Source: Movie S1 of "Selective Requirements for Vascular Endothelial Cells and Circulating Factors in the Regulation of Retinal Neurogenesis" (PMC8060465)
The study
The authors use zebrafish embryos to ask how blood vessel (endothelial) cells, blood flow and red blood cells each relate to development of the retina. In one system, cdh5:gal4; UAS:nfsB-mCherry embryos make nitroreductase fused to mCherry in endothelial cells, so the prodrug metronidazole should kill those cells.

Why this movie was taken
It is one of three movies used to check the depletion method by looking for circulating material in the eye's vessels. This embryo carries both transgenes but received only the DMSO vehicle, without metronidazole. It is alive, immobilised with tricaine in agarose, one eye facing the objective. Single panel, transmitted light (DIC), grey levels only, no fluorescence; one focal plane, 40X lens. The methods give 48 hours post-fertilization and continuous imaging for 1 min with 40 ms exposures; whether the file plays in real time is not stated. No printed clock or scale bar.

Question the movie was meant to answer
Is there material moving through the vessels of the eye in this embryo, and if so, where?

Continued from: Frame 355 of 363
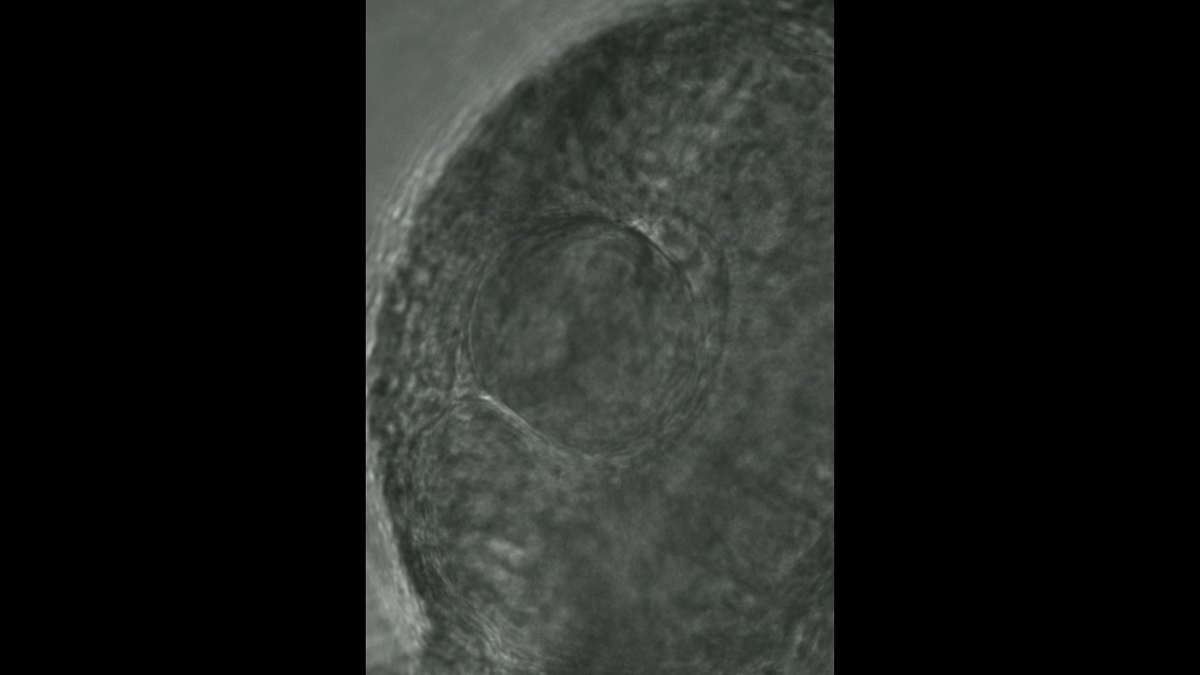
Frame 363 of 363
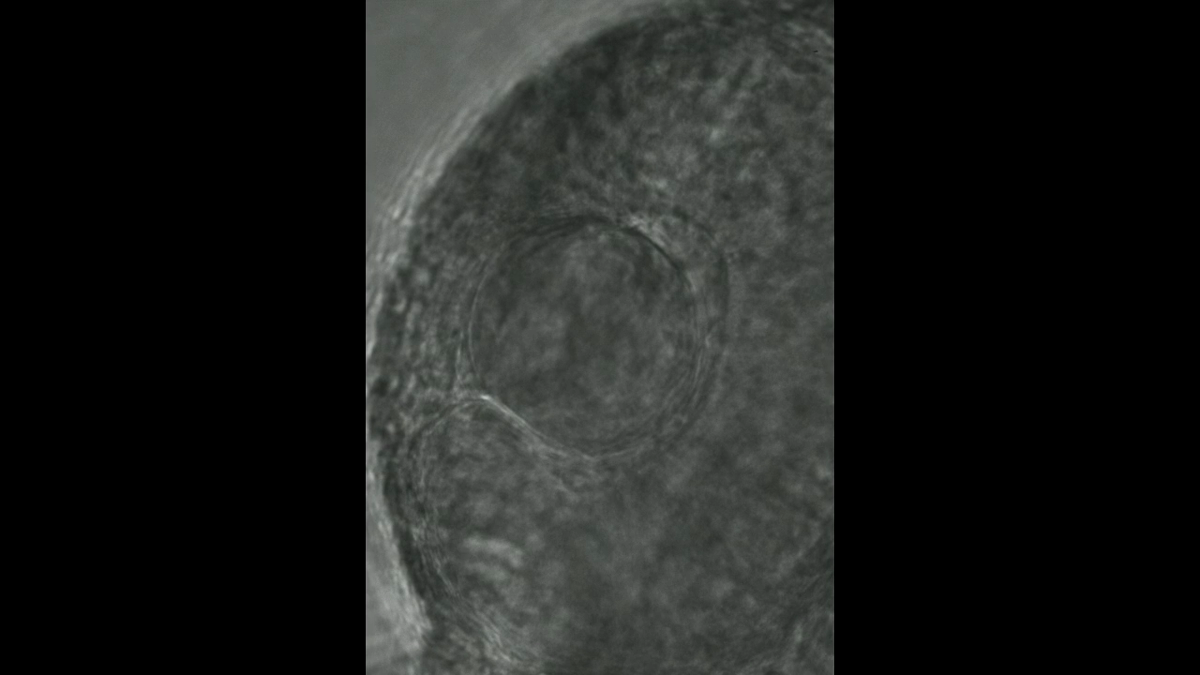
The red cells probably clear from the wide part of the crescent almost at once, leaving mostly plasma there as the recording ends. The two rounded, dark-centred bodies are gone in the very next distinct image; the frame that still shows them one step later only repeats the earlier image. The space between the lens edge and outer boundary then stays pale and fairly even. Both borders and the small cluster outside them hold their places, so passage out of view fits better than eye movement, although cells leaving the focal plane would look similar. No intermediate position is caught, so this pair's exit route is unknown.

Flow has not stopped, because contents still change in the radial channel, along the lower lens border, around the retinal lobe and in the streak beneath it. The pale crescent is therefore a local gap in red cells. Overall, this vehicle-treated eye has intermittent red-cell traffic through a network of routes, with cells approaching the lens along the radial channel and leaving past the lobe, as expected if its endothelium survived.

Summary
At about two days the avascular zebrafish retina depends on nearby vessels. From other work, hyaloid vessels lie behind the lens and leave through the fissure, while surface blood enters by a nasal radial vessel and leaves by dorsal and ventral ones (PMC4406013). This embryo carries nitroreductase in its endothelium but received no metronidazole, so its vessels should survive.

Blood moved along several routes throughout. Bodies travelled from the eye margin to the lens rim in a thin radial channel, slowing as they approached. Others left the notch, rounded the retinal lobe and streamed away beneath it. Faint features crept along the narrow crescent, away from its wide part. The wide crescent exchanged cell-sized bodies from the first interval to the last, with a burst near frame 150 and pale intervals between groups. Cells became scarce around the lobe from about frame 114 to 138, and in the radial channel from about 276 to 300, while other routes continued. Lens and retina stayed in place and in focus. Each image is shown about three times and playback speed is unknown, so only relative speeds are given.

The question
Yes: material moves through the vessels of this eye, and by more than one route. The best evidence is bodies advancing consistently toward the lens in the radial channel and away from it around and beneath the lobe, while retina between the paths stays still. The companion movie of a depleted eye (Movie S3) shows no comparable moving paths, whereas the metronidazole-treated eye without nitroreductase (Movie S2) does. The radial channel probably corresponds to the nasal radial vessel, and the lobe route to a ventral vessel or hyaloid vein, but orientation, vessel walls and cell type are unlabelled. Movement in the wide crescent is probably toward its lens-rim end; it may be hyaloid, part of the ring vessel, or both. Absolute speed is unknown. One embryo per condition cannot show how well depletion works.

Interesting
1. Red cells were shared unevenly: the lobe route nearly emptied around frames 114–138 while the radial channel still carried cells, and the crescent filled around frames 286–301 while the radial channel was empty. Cells may divide unequally between branches, making local oxygen delivery intermittent. Confidence is moderate for the gaps and low for the cause. Fast imaging of gata1-labelled red cells in all branches would test this.

2. Material crept through the narrow crescent at about one hundredth of a lens width per image, against about one twenty-fifth in the radial channel near the lens. This may be the last part of the ring vessel to form, since its posterior arm is still growing at 49 hours in other embryos (PMC4406013). Confidence is low for identity. Labelled endothelium with a plasma dye would show whether the lumen is open and how wide it is.

3. Change over the lens rose and fell about every four distinct images, and static retina did not. This is probably the heartbeat reaching out-of-focus vessels, with moderate confidence for the rhythm and low for its source. Recording the heart at the same time, or briefly stopping it, would test this.

